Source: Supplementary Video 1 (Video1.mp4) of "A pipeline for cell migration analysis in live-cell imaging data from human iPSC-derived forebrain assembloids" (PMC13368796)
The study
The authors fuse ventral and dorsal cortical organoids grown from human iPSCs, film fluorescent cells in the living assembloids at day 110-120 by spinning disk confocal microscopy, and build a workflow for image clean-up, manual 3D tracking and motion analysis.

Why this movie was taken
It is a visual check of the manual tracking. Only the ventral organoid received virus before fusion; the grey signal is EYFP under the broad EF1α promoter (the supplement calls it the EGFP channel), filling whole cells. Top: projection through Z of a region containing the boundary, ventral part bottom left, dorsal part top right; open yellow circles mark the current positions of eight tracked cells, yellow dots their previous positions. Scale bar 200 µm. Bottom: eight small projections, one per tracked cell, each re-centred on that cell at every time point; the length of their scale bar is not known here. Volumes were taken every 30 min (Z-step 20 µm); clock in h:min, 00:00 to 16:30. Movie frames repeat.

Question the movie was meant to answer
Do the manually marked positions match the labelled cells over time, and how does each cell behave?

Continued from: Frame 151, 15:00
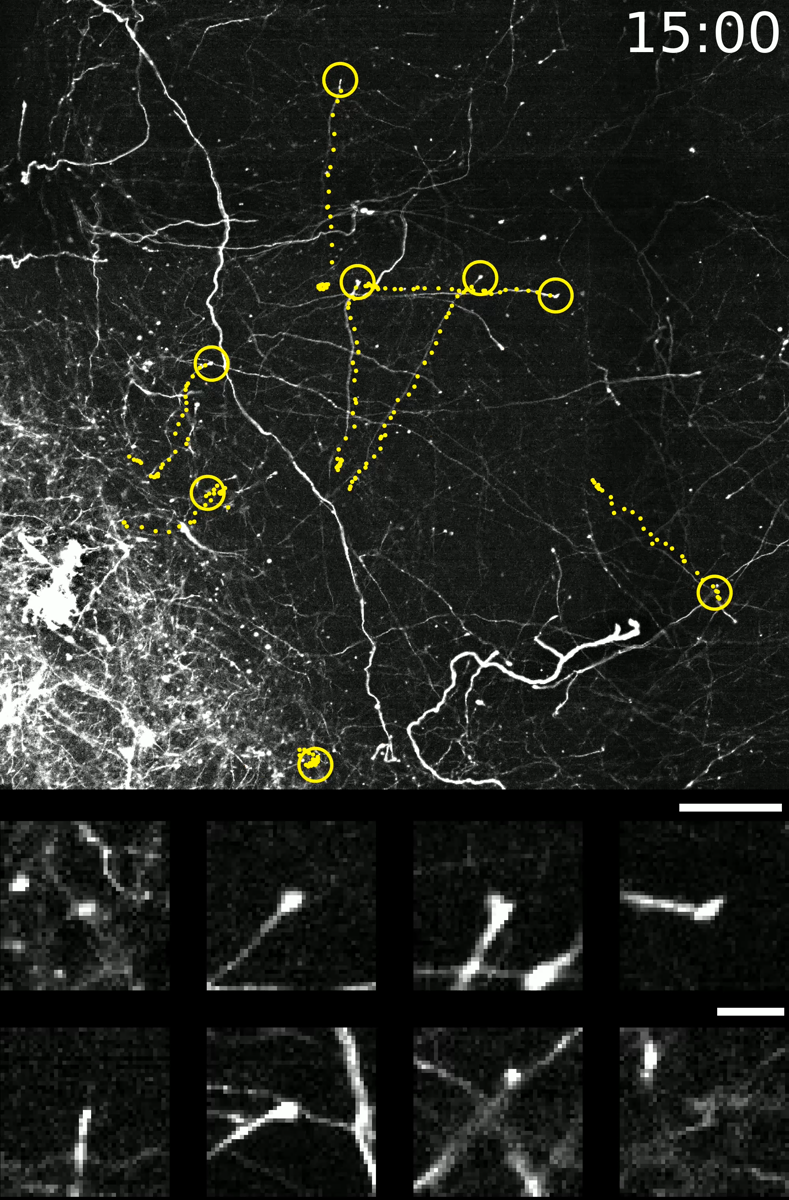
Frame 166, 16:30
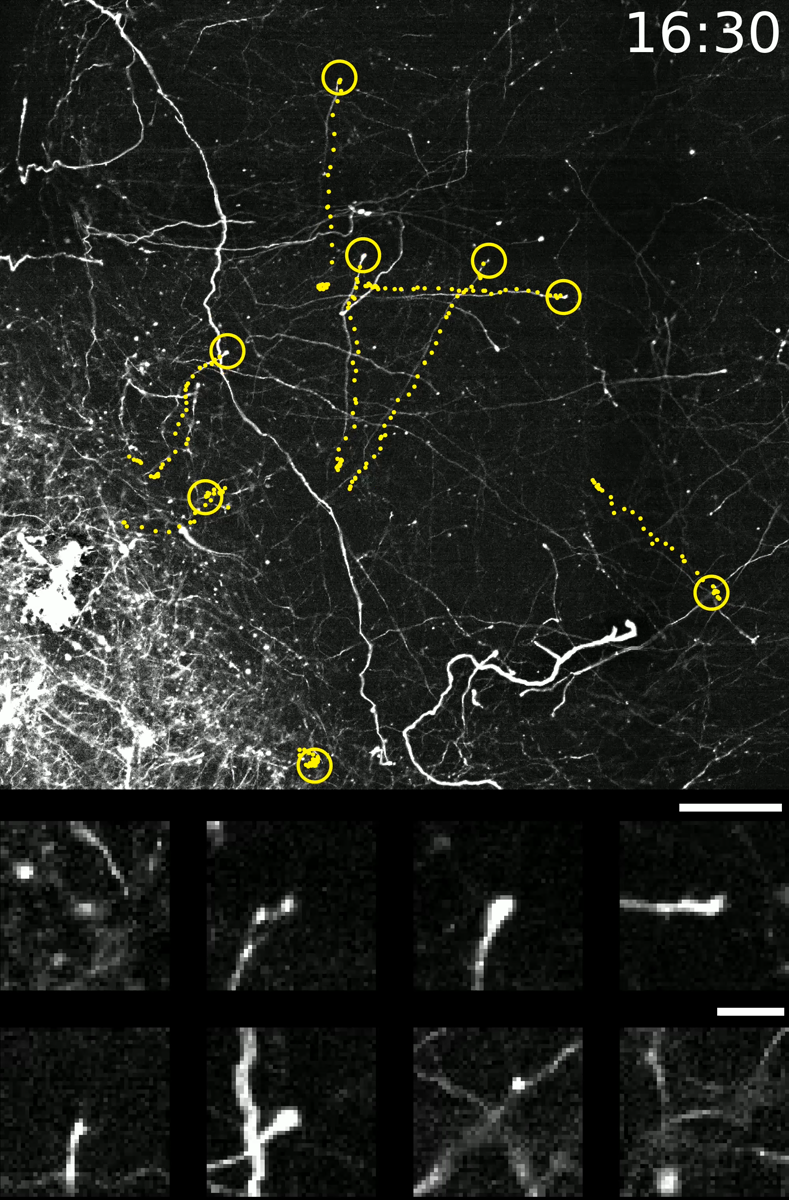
Crossing seems to be the usual outcome when these tracked tips meet a fibre. At the ventral edge, a stalk spans the long, thick process by 16:30 with a bulb just beyond it. A knob already stood on the far side at 15:30, while the tracked bulb was still on the near side, and a dimmer stalked bulb lay about 30 µm beyond the marker at 16:00. A second neurite is therefore probably involved, and the marker may have passed from one tip to another. Depth is unresolved.

One tip beyond the bright-tipped object's shaft gained about 8, then 23 and 24 µm. Its neighbour forked at 16:00; by 16:30 one prong carried the tip and the other had shrunk to a swelling, as when a growth cone stabilises one trial direction. An untracked tip crossed the same shaft from the other side and by 16:30 ended in a bulb on the first tip's stalk. The bright-tipped object slowed to about 7 µm per half hour and straightened, so its bend was no lasting turn. The long-idle tip almost stopped.

The farthest dorsal marker stayed at its fibre crossing while the tip it once followed grew about 53 µm farther and spread into a small fork. With no soma resolved, most credible tracks probably report neurite growth, not cell migration.

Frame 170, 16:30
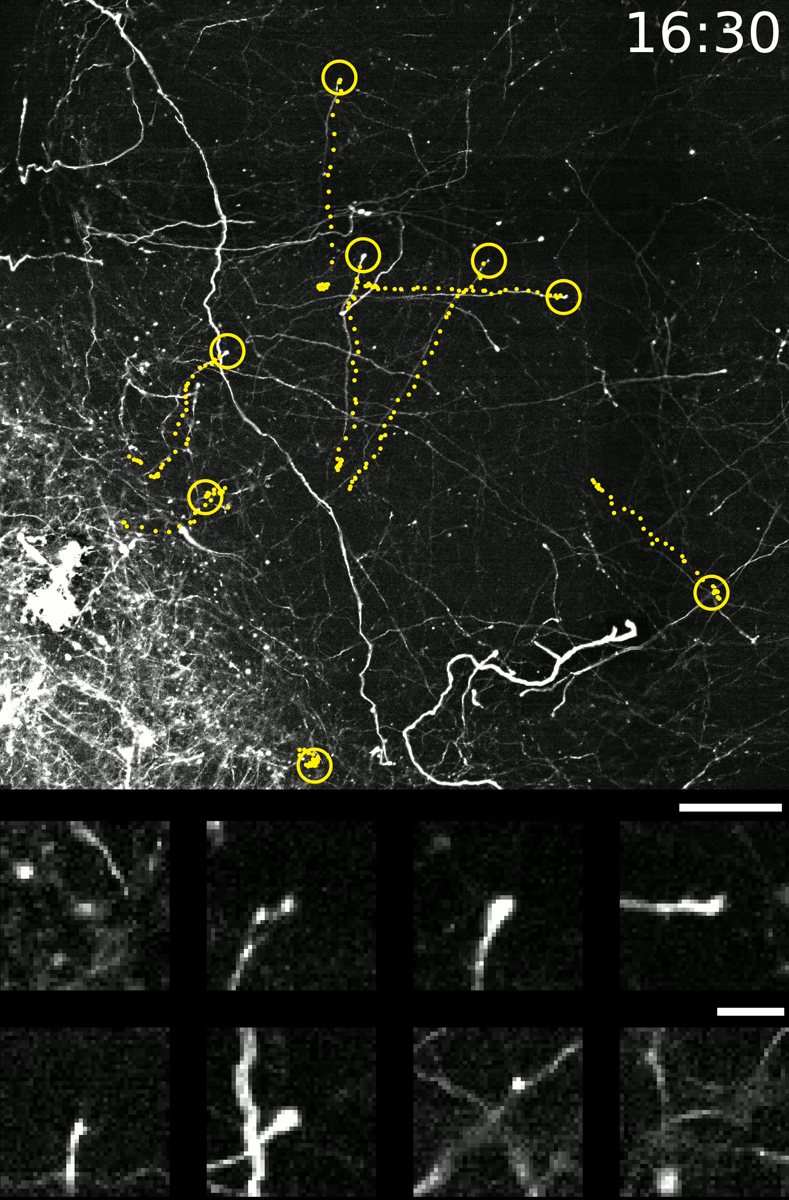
No biological time has passed: the clock stays at 16:30 and the same volume is repeated, so the stillness says nothing about whether tips or cells have stopped.

The completed tracks do allow a summary. Four dorsal tips ended roughly 390–500 µm from their starting positions on fairly straight paths, about 24–30 µm per hour on average, including the long-idle tip's early stall. Dorsal neurites as a whole crept some 30–40 µm toward the ventral side, about 20 µm more than ventral tissue, so growth through the tissue was slightly greater, about 410–520 µm. The tips therefore held a heading despite pauses and fibre crossings, probably through microtubule-stiffened shafts behind actively probing tips.

Axons in human brain organoid slices average about 41 µm per hour (PMC8547956) and mouse cortical interneurons about 55 (PMC7642122), so speed alone cannot identify these objects. The shaft is more telling: the bright-tipped object leaves a continuous labelled process along most of its path, as an elongating neurite would, whereas migrating interneurons usually retract their trailing process (PMC10538647). The lowest track hardly moved, and the one that began nearest the bright clump supports little reliable movement. A nuclear or interneuron marker would be needed to settle identity.

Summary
EYFP-filled processes, most likely from the ventral organoid, spread through dorsal tissue mainly by growth at their tips. In other systems, actin-rich growth cones probe and grip while microtubules stabilise the shaft behind; the bulb-ended tips here behave accordingly, although neither structure is labelled. Outgrowth was under way at 00:00. By 01:30 a tracked tip had sprouted from the thick process's branch point, and by 04:00 tips were extending, branching and crossing one another, with pauses and withdrawals; one turned at 04:30–05:00. From about 06:30 several advanced together, often 15–35 µm per half hour. Four tracked dorsal positions ended about 390–500 µm from their starts by 16:30, roughly 24–30 µm per hour overall, while dorsal tissue itself crept some 30–40 µm toward the ventral side. Tips beside the thick process crossed neurites at 07:00–08:00 and 10:00–11:00, and the bright-tipped object's shaft by 14:30. The farthest dorsal tip advanced about 340 µm by 13:30 and nearly 100 µm more by 16:30, after its marker had stopped at a fibre crossing. No soma pulled forward by nuclear jumps was resolved, so neurite growth explains the reliable motion better than cell migration.

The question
The movie answers it partly. Marked positions match labelled structures well for the four long dorsal tracks once their tips are distinct, as the 09:30, 13:30 and 16:30 close-ups show. Early positions are weaker: at 00:00 and 04:00 some markers sit on empty background, and two apparent leaps of about 40–50 µm (02:30, 08:00) are markers catching up with tips that had already grown. The stalked ventral-edge object is credible from about 08:30 to 15:00, but its earlier path includes a likely target switch, and its crossing of the thick process may mix two neurites. The farthest dorsal track loses its tip after 13:30. The lowest track wanders among look-alike spots before settling on one compact, nearly motionless spot from about 09:00; the other ventral-edge track shows changing targets. The behaviours are stop-and-go advance, turning and fibre crossing, but whether these objects are cells remains unproven without resolved somata.

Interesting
Two tracked "cells" appear to be side branches of one process. By 01:30 both stalks beside the thick process run to its branch point, and their tips later grow about 400–500 µm. Confidence is moderate to high, limited by projection. The long-idle tip may be another branch, but a gap to the bright-tipped object's shaft remains, so confidence is low. Finer Z-steps and sparse multicolour labelling would test both.

Tip encounters end differently. Many tips cross fibres, whereas two opposing untracked tips met by 05:00 and formed one lasting line. Such selective contact could reflect adhesion between matching neurites, or different depths. The events are clear; the cause is not. Adhesion-molecule reporters with finer Z-steps would help.

A growing tip may pull on another neurite. At 12:00–12:30 an existing sag in a crossed neurite sharpened into a V, then softened by 13:30 as the bulb pulled clear; the neurite's own end also withdrew or faded, so confidence is low. Cutting the stalk by laser should change the bend if they are linked.

